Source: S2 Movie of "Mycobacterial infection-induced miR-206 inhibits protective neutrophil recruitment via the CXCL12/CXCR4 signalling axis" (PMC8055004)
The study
The authors use zebrafish embryos infected with Mycobacterium marinum to test what the host microRNA miR-206 does during early mycobacterial infection, including in the neutrophil response.

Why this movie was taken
It shows a miR-206 knockdown embryo, to be compared with a separate movie of a control embryo. Embryos were injected with a miR-206 antagomiR at the single-cell stage, then infected with M. marinum in the trunk (about 200 CFU, at about 1.5 days post fertilisation), away from the caudal haematopoietic tissue. They were mounted in low-melting agarose and filmed live at 28°C. Neutrophils are red (lyzC:dsred), M. marinum is green (Wasabi), and yellow marks overlap of the two signals. Single panel. The printed clock gives hours post infection and runs from 01:00 to 22:16 (apparently hours:minutes). Methods state a frame every 60–180 s; the interval in this file is not stated. Scale bar 100 µm.

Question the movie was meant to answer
In a miR-206 knockdown embryo, how do the number and position of neutrophils around the trunk infection site change over time, if at all?

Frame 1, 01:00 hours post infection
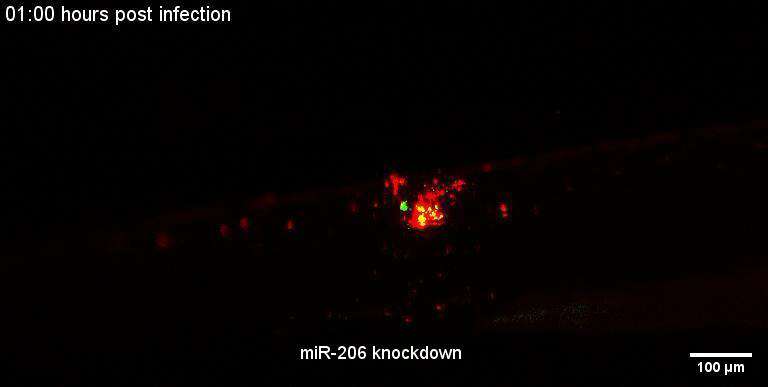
Neutrophils, the embryo's fast-moving phagocytes, are already massed on the mycobacteria one hour after injection. In zebrafish of this age, neutrophils move between haematopoietic tissue, circulation and tissues; wound signals, microbial products and chemokines such as Cxcl8 draw them to damage or infection, while Cxcl12–Cxcr4 signalling can retain them. Macrophages also engulf M. marinum but are unlabelled here. MicroRNAs such as miR-206 normally bind target mRNAs and lower their output, so the antagomiR should release those targets, possibly including genes that control neutrophil traffic. The movie asks how many neutrophils gather and how long they stay.

At this point, lyzC:dsred marks a dense cluster, roughly 50 µm across, in which individual cells cannot be counted, with more neutrophils extending toward the nearby body edge. Wasabi-labelled bacteria overlap much of the cluster's core, consistent with phagocytosis, though cells lying above or below bacteria would look the same. A compact bacterial clump beside it has little neutrophil signal. Other neutrophils are scattered along the trunk, perhaps patrolling or en route. Recruitment began before filming, and the needle wound probably contributed, so this early gathering alone cannot be attributed to miR-206 loss.

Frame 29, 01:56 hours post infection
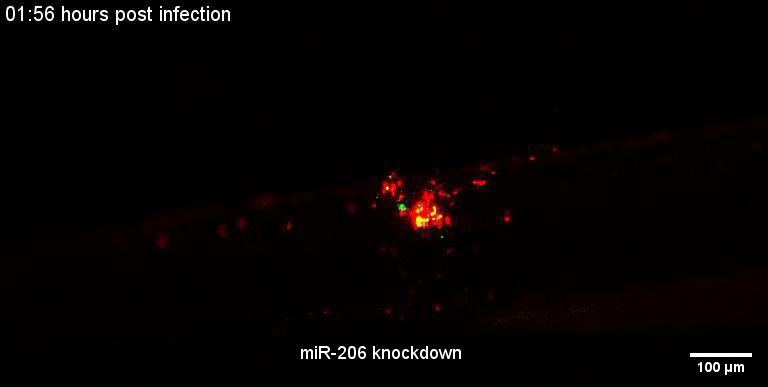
The neutrophil swarm holds its place on the bacteria over this hour while its edges exchange cells: the core keeps its size and its lyzC:dsred–Wasabi overlap, but individual neutrophils string out from its flank along the body edge. Two reach roughly 200 µm from the core, and their stepwise outward advance at a few µm/min fits crawling. They may be leaving early (reverse migration) or patrolling the skin near the wound; whether they came from the core cannot be traced. One elongated cell in this arm stays put, so the movement is not collective.

The smaller group near the body edge loosens and gains bright overlap spots, suggesting that its neutrophils have taken up or touched bacteria. The nearby bacterial clump dims and looks about a third smaller, perhaps through phagocytosis, including by unlabelled macrophages, or a focus shift. On the core's trunk side, a small Wasabi spot comes and goes at changing places 45–100 µm from the core, so one or more phagocytes may already be carrying bacteria.

The row of dim spots along the trunk barely moves, so my earlier "patrolling or en route" reading is unlikely; they could be resting neutrophils or autofluorescence.

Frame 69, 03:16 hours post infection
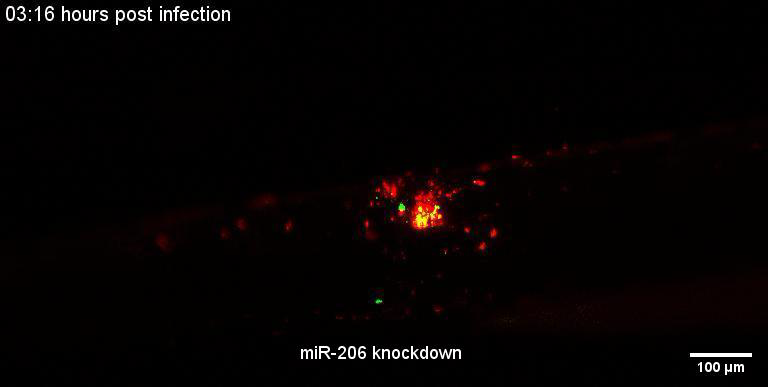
The neutrophil swarm still holds at the infection site past three hours, maintained alongside traffic at its edges. The core neither disperses nor clearly grows, while its lyzC:dsred–Wasabi overlap becomes stronger on the trunk side, fitting continued uptake or tighter packing around bacteria. Single neutrophils come and go on both flanks in no common direction, probably a mix of arrival, searching and departure. One apparently leaves the smaller group at about 02:12, crosses the body edge, probably into the fin fold, at about 6 µm/min, then slows and probably turns back to the edge, so outward movement need not be lasting reverse migration.

Bacteria are already on the move. On the trunk side, a small Wasabi spot advances about 80 µm to the core's edge between 02:04 and 02:20, at roughly 5 µm/min and with no neutrophil moving with it, so an unlabelled macrophage probably carries it. Farther off, about 150 µm deeper in the trunk, a second spot brightens in place; growth is unlikely this quickly, so its bacteria were probably carried there or came into focus.

The compact bacterial clump persists as a rounded, bright, largely neutrophil-poor mass, so my earlier suggestion that phagocytosis was breaking it up is not supported.

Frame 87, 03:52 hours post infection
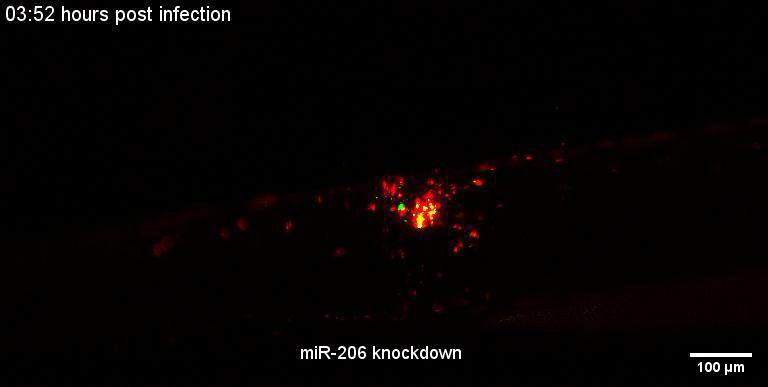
The neutrophil swarm is still being maintained at nearly four hours, and its cells now probe the bacteria it had left largely uncovered. lyzC:dsred signal briefly overlaps the compact Wasabi clump at about 03:40, then separates within roughly 10 minutes, leaving the clump in place. A neutrophil probably touched or crawled over it without clearing it, although passage at another depth would look the same.

In the core, overlap becomes more spotty without a clear loss of area, perhaps as neutrophils carrying bacteria rearrange. On the flank beyond the clump, one neutrophil apparently crawls away into the trunk at up to 4–5 µm/min, then slows; another moves outward nearer the body edge. On the opposite flank, neutrophils linger within about 100 µm, so departure is not general.

The deeper Wasabi spot dims within eight minutes, too fast for killing to be likely. A faint spot, probably the same one, then shifts about 45 µm along the trunk between 03:24 and 03:48, at roughly 2 µm/min, so a crawling phagocyte partly out of focus probably carries it.

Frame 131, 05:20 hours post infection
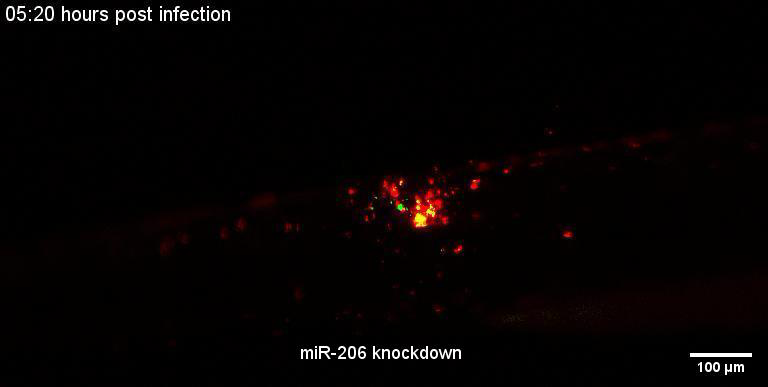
The neutrophil swarm keeps its dense core on the bacteria past five hours, while its outer cells redistribute. Within the core, lyzC:dsred–Wasabi overlap consolidates from scattered spots into a more continuous patch on the trunk side, probably as bacteria-laden neutrophils pack together. Bacterial growth is unlikely to contribute much, because M. marinum divides over hours.

Departure is clearest on the flank beyond the core. One neutrophil that had waited about 70 µm from the core sets off at about 04:16 and crawls along the trunk, at 4–5 µm/min until 04:48 and then roughly 2 µm/min, ending nearly 240 µm from the core. It leaves the swarm's margin, which resembles reverse migration, though patrolling is possible and its origin in the core is not shown. A neighbour lingers for most of the interval, then shifts a short distance deeper, leaving this flank sparser. Opposite, several neutrophils remain or reappear around the compact bacterial clump, which persists largely uncovered. Redistribution therefore fits better than general resolution, and without the control it cannot be assigned to miR-206 loss.

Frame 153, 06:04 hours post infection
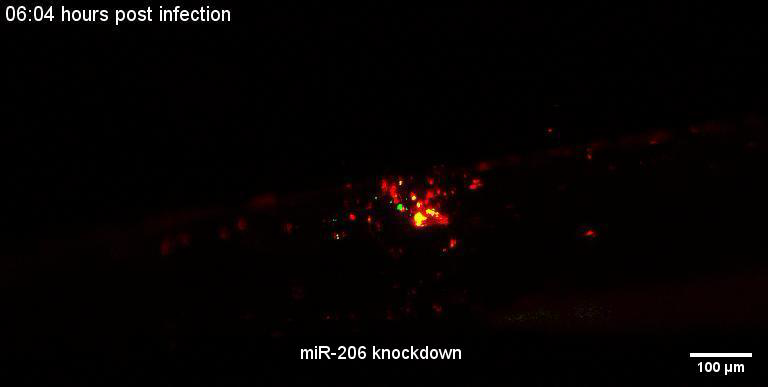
The neutrophil swarm remains anchored on the bacteria at six hours but its core is thinning, while outer neutrophils search rather than leave steadily. The trunk neutrophil I described as resembling reverse migration moves about 30 µm farther out by 05:28, pauses, drifts back a similar distance by 05:56, then moves outward again at up to about 5 µm/min. This back-and-forth path fits patrolling better.

The core keeps strong lyzC:dsred–Wasabi overlap but loses much of its side toward the body edge, its continuous mass shrinking from nearly 60 to just over 40 µm in that direction. Some cells spread along the trunk side, but total neutrophil signal also dips, so a few neutrophils probably move out as others repack. Just deeper, a neutrophil with a Wasabi-overlap spot lingers, shifting by no more than about 20 µm, so carrying or touching bacteria has not sent it away.

Beyond the compact bacterial clump, which persists, bacteria are being carried. One Wasabi spot with little lyzC:dsred advances about 50 µm along the trunk from 05:24 to 05:36, at roughly 4 µm/min, to 160 µm from the core before turning back, probably inside a macrophage. Another overlaps lyzC:dsred strongly, probably inside a neutrophil.

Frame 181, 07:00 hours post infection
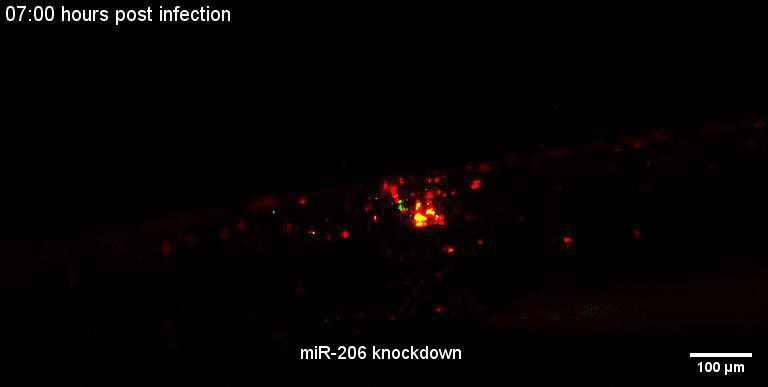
Bacteria continue to be carried outward from the infection site, now both with and without neutrophil signal, while the swarm persists. From 06:44, a small Wasabi spot beyond the compact clump advances about 60 µm along the trunk at 5–6 µm/min, then stalls about 240 µm from the core. M. marinum does not swim, so a crawling phagocyte probably carries it; with little lyzC:dsred signal, an unlabelled macrophage is likely, and macrophages are known to spread this bacterium in zebrafish embryos (PMC4348563). Nearer the body edge, a neutrophil with a Wasabi-overlap spot crawls outward a similar distance from 06:44 to 06:56, at about 5 µm/min, so neutrophils probably carry bacteria away too.

On the opposite flank, the trunk neutrophil holds until 06:32, then apparently returns about 50 µm toward the core within 12 minutes, further supporting patrolling. A second neutrophil appears over 300 µm out and settles there. The bacteria-associated neutrophil just deeper than the core barely moves.

Within the core, overlap separates again into spots without dispersal, probably through repacking. The compact clump loses its rounded form, becoming narrower and broken beside neutrophils; they may be removing or deforming it, though focus could contribute.

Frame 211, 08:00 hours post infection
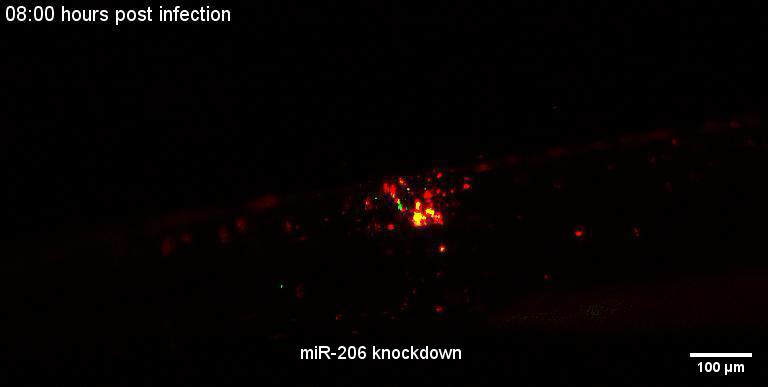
Bacteria are now carried deeper into the trunk, probably inside a searching phagocyte. A Wasabi spot first seen away from the body edge at 07:20 travels about 130 µm by 07:48, at roughly 4–5 µm/min, to about 300 µm from the core, then turns back about 50 µm by 08:00. Crawling speed, a reversal and little lyzC:dsred again favour an unlabelled macrophage. It may be the spot followed earlier, but a second bacterial spot was nearby, so its identity is uncertain.

Neutrophils on the same flank do not follow it. One stays almost still until 07:32, then moves about 70 µm toward the core by 08:00, at 2–3 µm/min, so the site probably still attracts them. On the opposite flank, the outlying trunk neutrophils stay more than 200 µm away.

The core keeps its size and strong overlap. The compact clump stays narrow and broken but does not disappear, so an hour beside neutrophils has not cleared it.

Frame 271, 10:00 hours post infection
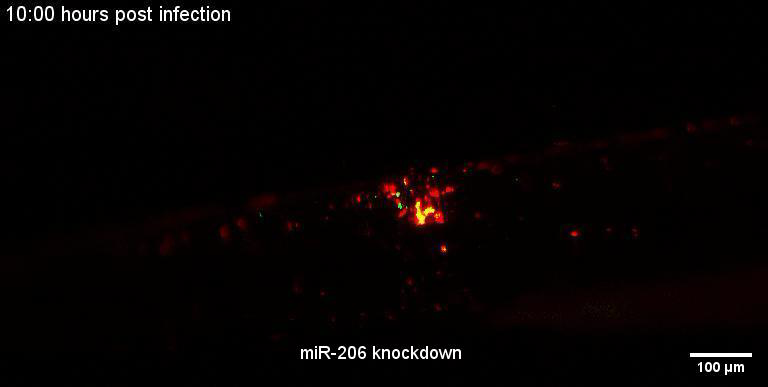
The infection site still draws neutrophils back at ten hours. The neutrophil that approached by 08:00 apparently turns and crawls about 50 µm away by 08:20, waits there until about 09:00, then returns to sit beside the remains of the compact clump by 10:00. On the opposite flank, the neutrophil that had sat near the body edge since filming began crawls about 35 µm inward by 09:00 and settles at the swarm's margin. Leaving and returning fits local searching better than reverse migration.

The core itself is now thinner, covering about a quarter less area than at one hour, so these arrivals have not yet offset earlier losses. Its lyzC:dsred–Wasabi overlap joins into a continuous, branched patch by 09:00 and keeps that shape, probably as bacteria-laden neutrophils pack stably. The clump persists as a few separate spots, one now overlapping neutrophil signal. The bacteria-associated neutrophil deeper in the trunk and the two outlying ones barely shift.

Bacteria keep travelling: a Wasabi spot, probably the same one throughout, reaches about 370 µm from the core by 09:00, then doubles back toward the body edge at up to about 6 µm/min, as expected of a roaming macrophage. On the opposite flank, another moves from deeper in the trunk toward the body edge between 09:00 and 10:00, so transport occurs there too.

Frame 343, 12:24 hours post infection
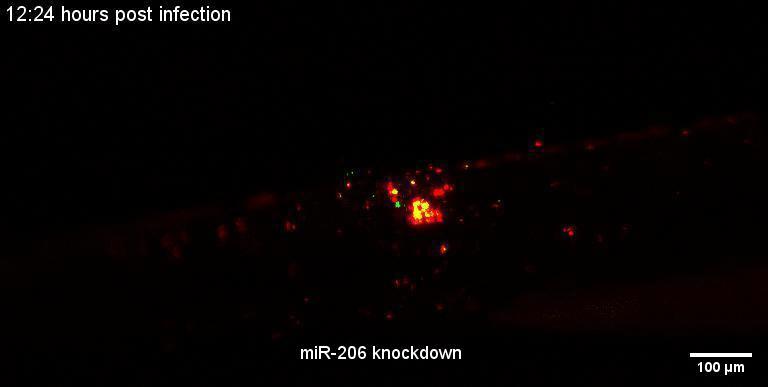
The neutrophil swarm begins to refill around its bacteria rather than dispersing: the core's strongly lyzC:dsred-positive area grows by roughly a quarter from 10:00, through arrivals, tighter packing or cells moving into focus. lyzC:dsred–Wasabi overlap changes from a branched patch to a compact one by 11:36, then to rounded lobes, while the core stays about 50 µm across. My stable-packing reading at 10:00 was therefore too strong: the cells still rearrange, and bacteria-laden neutrophils may be rounding up.

Beside the core, one remnant of the bacterial clump gains strong neutrophil overlap by 10:48 and keeps it, probably through uptake, whereas another stays bright and uncovered. Neutrophils on that flank become sparser near the core, although overlap-positive cells linger or reappear 120–170 µm out. Across the body edge, a neutrophil is probably exploring the fin fold by 12:24, about 200 µm from the core.

Bacterial traffic runs both ways. A Wasabi spot travels roughly 75 µm toward the site between 10:00 and 10:48, at 1–2 µm/min, and reaches neutrophils at the swarm's margin by about 11:08. It then moves away again, to about 100 µm from the core by 11:32, and is back at the core's edge by 11:52, as expected of a macrophage searching around the swarm rather than delivering bacteria to it.

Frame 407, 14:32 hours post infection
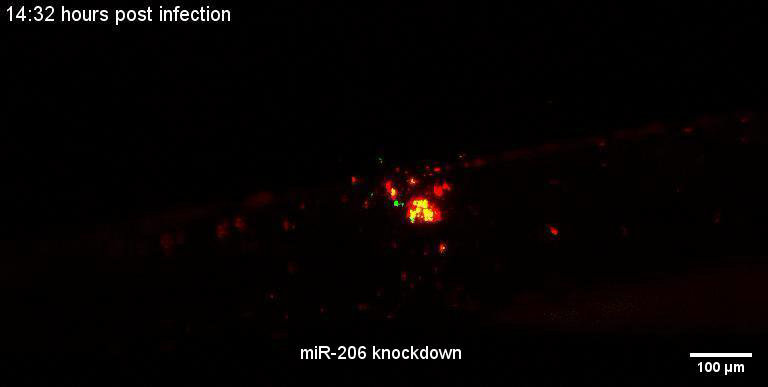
The neutrophil swarm keeps its ground on the bacteria past fourteen hours, with no sign of resolution, while bacteria-carrying cells converge on it. The core stays about 50 µm across, but lyzC:dsred–Wasabi overlap extends from its separate lobes across more of the swarm by 14:12. Total Wasabi signal in the core rises as well, by roughly a sixth, so repacking alone is unlikely; incoming bacteria, slow growth, or bacteria turning into focus could each add to it. The bright remnant beside it remains largely uncovered.

On the flank opposite that remnant, a Wasabi spot that starts beside a neutrophil at 12:24 travels about 75 µm to the core's margin by 13:08, at roughly 2 µm/min. It shows little lyzC:dsred on the way, so a macrophage probably carries it, although the spot is faint. Another probably moves along the body edge toward and then past the swarm, so approaching bacteria need not join it; two spots there by 13:48 make identity uncertain.

The neutrophil I placed in the fin fold is probably back at the body edge by 12:44, again suggesting local searching. An outlying trunk neutrophil, long parked, creeps about 25 µm toward the core after 13:48 and elongates, probably polarising to crawl.

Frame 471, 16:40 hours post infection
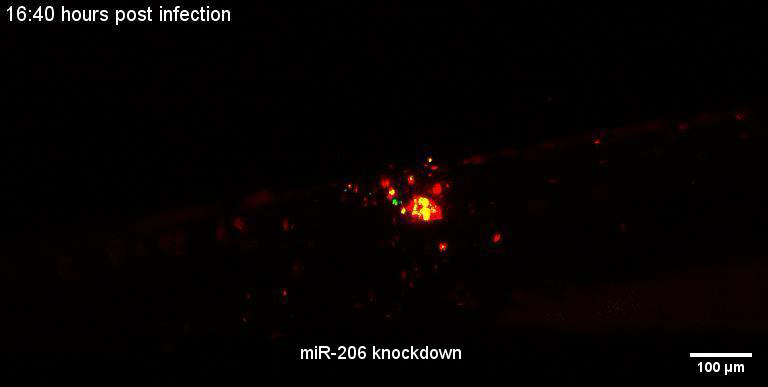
The infection site still appears to attract neutrophils at nearly seventeen hours: the long-parked trunk neutrophil that had begun to creep now crawls about 90 µm inward, ending roughly 125 µm from the core. It advances in steps of up to about 2 µm/min, averaging well under 1 µm/min, slower than the earlier searching cells, and stalls after 16:20. Its largely direct path fits weak chemotaxis, perhaps toward bacterial or phagocyte-derived signals, although searching could also bring it closer. Its outer neighbour barely moves, so the response is not general.

The swarm holds its ground. lyzC:dsred–Wasabi overlap splits into lobes, then gathers centrally, leaving a neutrophil-rich margin with little bacterial signal on the side away from the clump. This probably reflects repacking rather than clearance. On the clump side, an overlap-positive spot separates slightly from the core and stays close, perhaps a bacteria-laden neutrophil at the margin. The bright clump remnant remains uncovered, and the bacteria-associated neutrophil deeper in the trunk stays put, so neither clearance nor resolution is evident.

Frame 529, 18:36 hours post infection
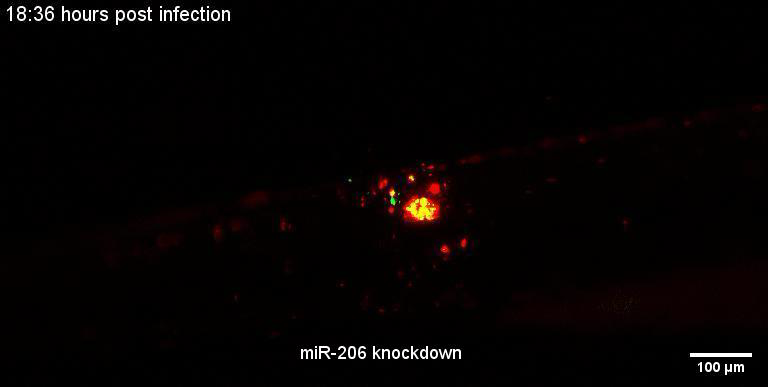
The infection site still holds its neutrophil swarm past eighteen hours, and late neutrophils keep closing on it from both flanks. The trunk neutrophil resumes crawling, nearly 30 µm inward by 17:08 at roughly 1 µm/min, then slows sharply before edging in again, ending about 85–90 µm from the core. Its path leads more directly to the bacteria-associated neutrophil deeper in the trunk, now only about 30 µm away, so a local signal from that cell or its bacteria may be guiding it, rather than the core alone. On the opposite flank, deeper in the trunk, a small dim neutrophil moves about 95 µm inward from 17:16, also near 1 µm/min and with no reversal, to about 180 µm from the core, which strengthens the case for a lasting attraction.

In the swarm, the neutrophil-rich margin narrows as lyzC:dsred–Wasabi overlap fills more of a rounder core and its Wasabi signal strengthens. The overlap-positive spot at its margin is gone by 17:40, perhaps rejoining it. Tighter packing and bacterial growth could both contribute by now.

Along the body edge, a Wasabi spot moves out to nearly 190 µm by 17:12, then turns back, again macrophage-like. The clump remnant persists, largely uncovered, so neither clearance nor resolution is evident.

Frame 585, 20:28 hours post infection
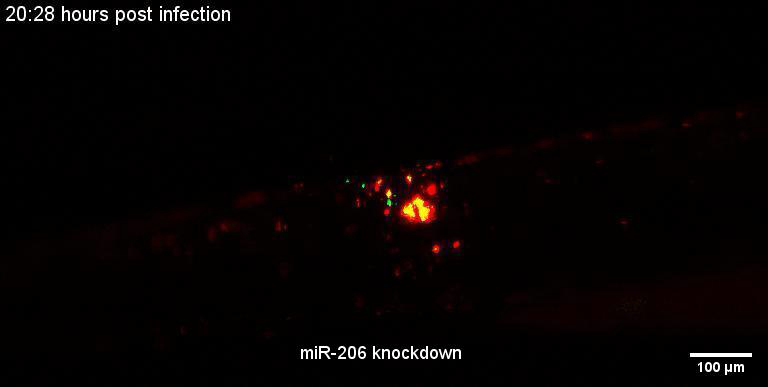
The neutrophil swarm still holds the bacteria past twenty hours, but the late neutrophil's approach has stalled. It stays about 80–85 µm from the core and roughly 30 µm from the bacteria-associated neutrophil, and it looks rounder by 20:28, probably because it has lost its crawling polarity. That weakens my suggestion that this neighbour's signal was guiding it, though both cells shift slightly in the same direction late on. The small neutrophil on the opposite flank keeps crawling inward at about 1 µm/min to roughly 140 µm from the core by 19:28, then cannot be followed, so attraction has not ended everywhere.

In the core, the lyzC:dsred–Wasabi overlap that had filled out splits from 18:52 around a neutrophil-rich cleft, while the swarm stays about 50 µm across. This reversal shows that repacking made part of the earlier filling, but Wasabi signal falls back by only about a tenth, so some bacterial growth remains possible.

Near the body edge, Wasabi signal shifts back and forth by about 25 µm, and two spots are visible by 20:28; macrophages may be milling there, or two carriers may alternate in focus. A small neutrophil appears about 150 µm out at 19:48 and is gone by 20:12, probably passing through. The clump remnant persists, with no general departure.

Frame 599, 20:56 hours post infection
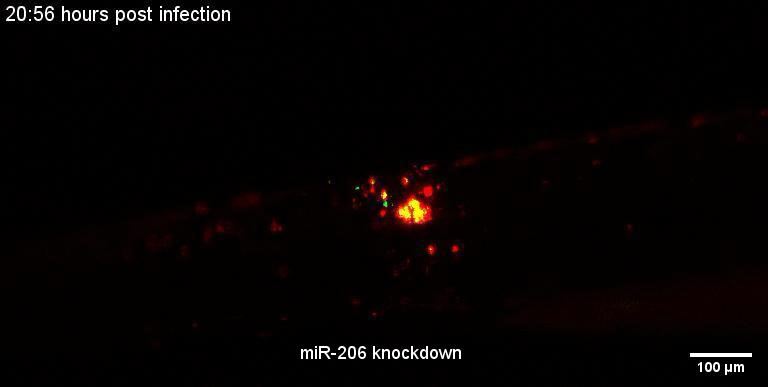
The neutrophil swarm still holds the bacteria at nearly twenty-one hours, with little traffic around it. The core stays about 50 µm across, and the neutrophil-rich cleft becomes less distinct as lyzC:dsred–Wasabi overlap rearranges into less regular patches. The cleft was therefore less lasting than I suggested, and continued repacking fits better than clearance.

Near the body edge, one Wasabi spot moves roughly 20–25 µm farther from the core, fastest at about 1.5–2 µm/min before 20:44, then slows and dims. A second spot nearer the swarm barely moves over the same period. Seeing both together favours two separate carriers, probably macrophages, over one cell moving back and forth.

The late neutrophil remains stalled and separates slightly from the bacteria-associated neutrophil, further weakening the local-guidance idea. Core and neighbours now shift together, so the cells' earlier shared movement may have been tissue drift. The clump remnant persists, and no general departure is visible.

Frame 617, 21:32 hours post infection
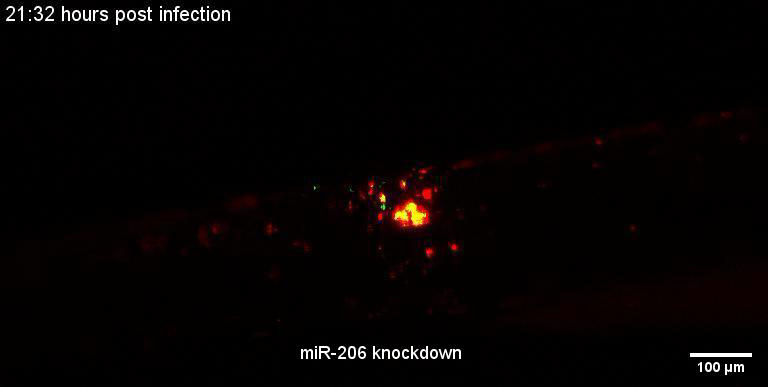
The neutrophil swarm still occupies the infection site past twenty-one and a half hours, with little net gain or loss. The core stays about 50 µm across, and its neutrophil-rich cleft becomes distinct again from about 21:16, dividing the lyzC:dsred–Wasabi overlap into lobes. The cleft's fading at 20:56 was therefore temporary; shifting packing still fits best.

Near the body edge, the outer Wasabi carrier pauses until about 21:08, appears as two bright points at 21:16, then moves outward roughly 15 µm by 21:24 before slowing, ending about 160 µm from the core. The points could be bacteria in separate parts of one stretched macrophage, or two cells. The inner carrier barely moves beyond tissue drift.

Along the same flank but deeper in the trunk, a faint elongated neutrophil appears by 21:20 and shifts slightly outward, probably patrolling; nothing shows that it left the swarm. The late neutrophil remains stalled near the bacteria-associated one, and the clump remnant persists.

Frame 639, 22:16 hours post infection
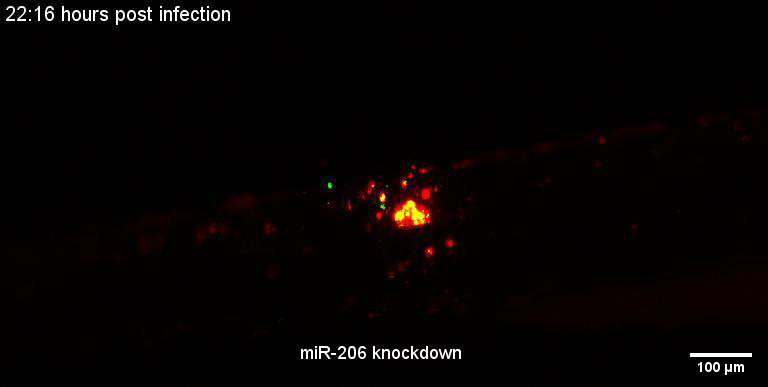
The neutrophil swarm still holds the bacteria when filming ends at just over twenty-two hours, and the site may still be drawing neutrophils in. Deeper in the trunk, a small neutrophil appears about 150 µm from the core at 21:40, crawls at up to about 6 µm/min, pauses until 21:56, then skirts the site. By 22:16 it has probably reached a dim neutrophil patch about 80 µm away, though the last link is uncertain; searching fits as well as chemotaxis. The late neutrophil creeps roughly 8 µm inward while its bacteria-associated neighbour stays put, so it was not permanently stalled.

Near the body edge, the outer Wasabi carrier turns back about 25 µm by 21:40, then parks, again macrophage-like. The core stays about 50 µm across as its cleft breaks into smaller gaps between lyzC:dsred–Wasabi overlap, fitting repacking, and the clump remnant persists.

Across the movie, the core's neutrophil signal dipped by about a fifth toward nine hours and had returned to its starting level by the end. This embryo therefore shows sustained occupation of the site, with partial thinning and refilling, local traffic and no resolution; attributing that to miR-206 loss requires the control.

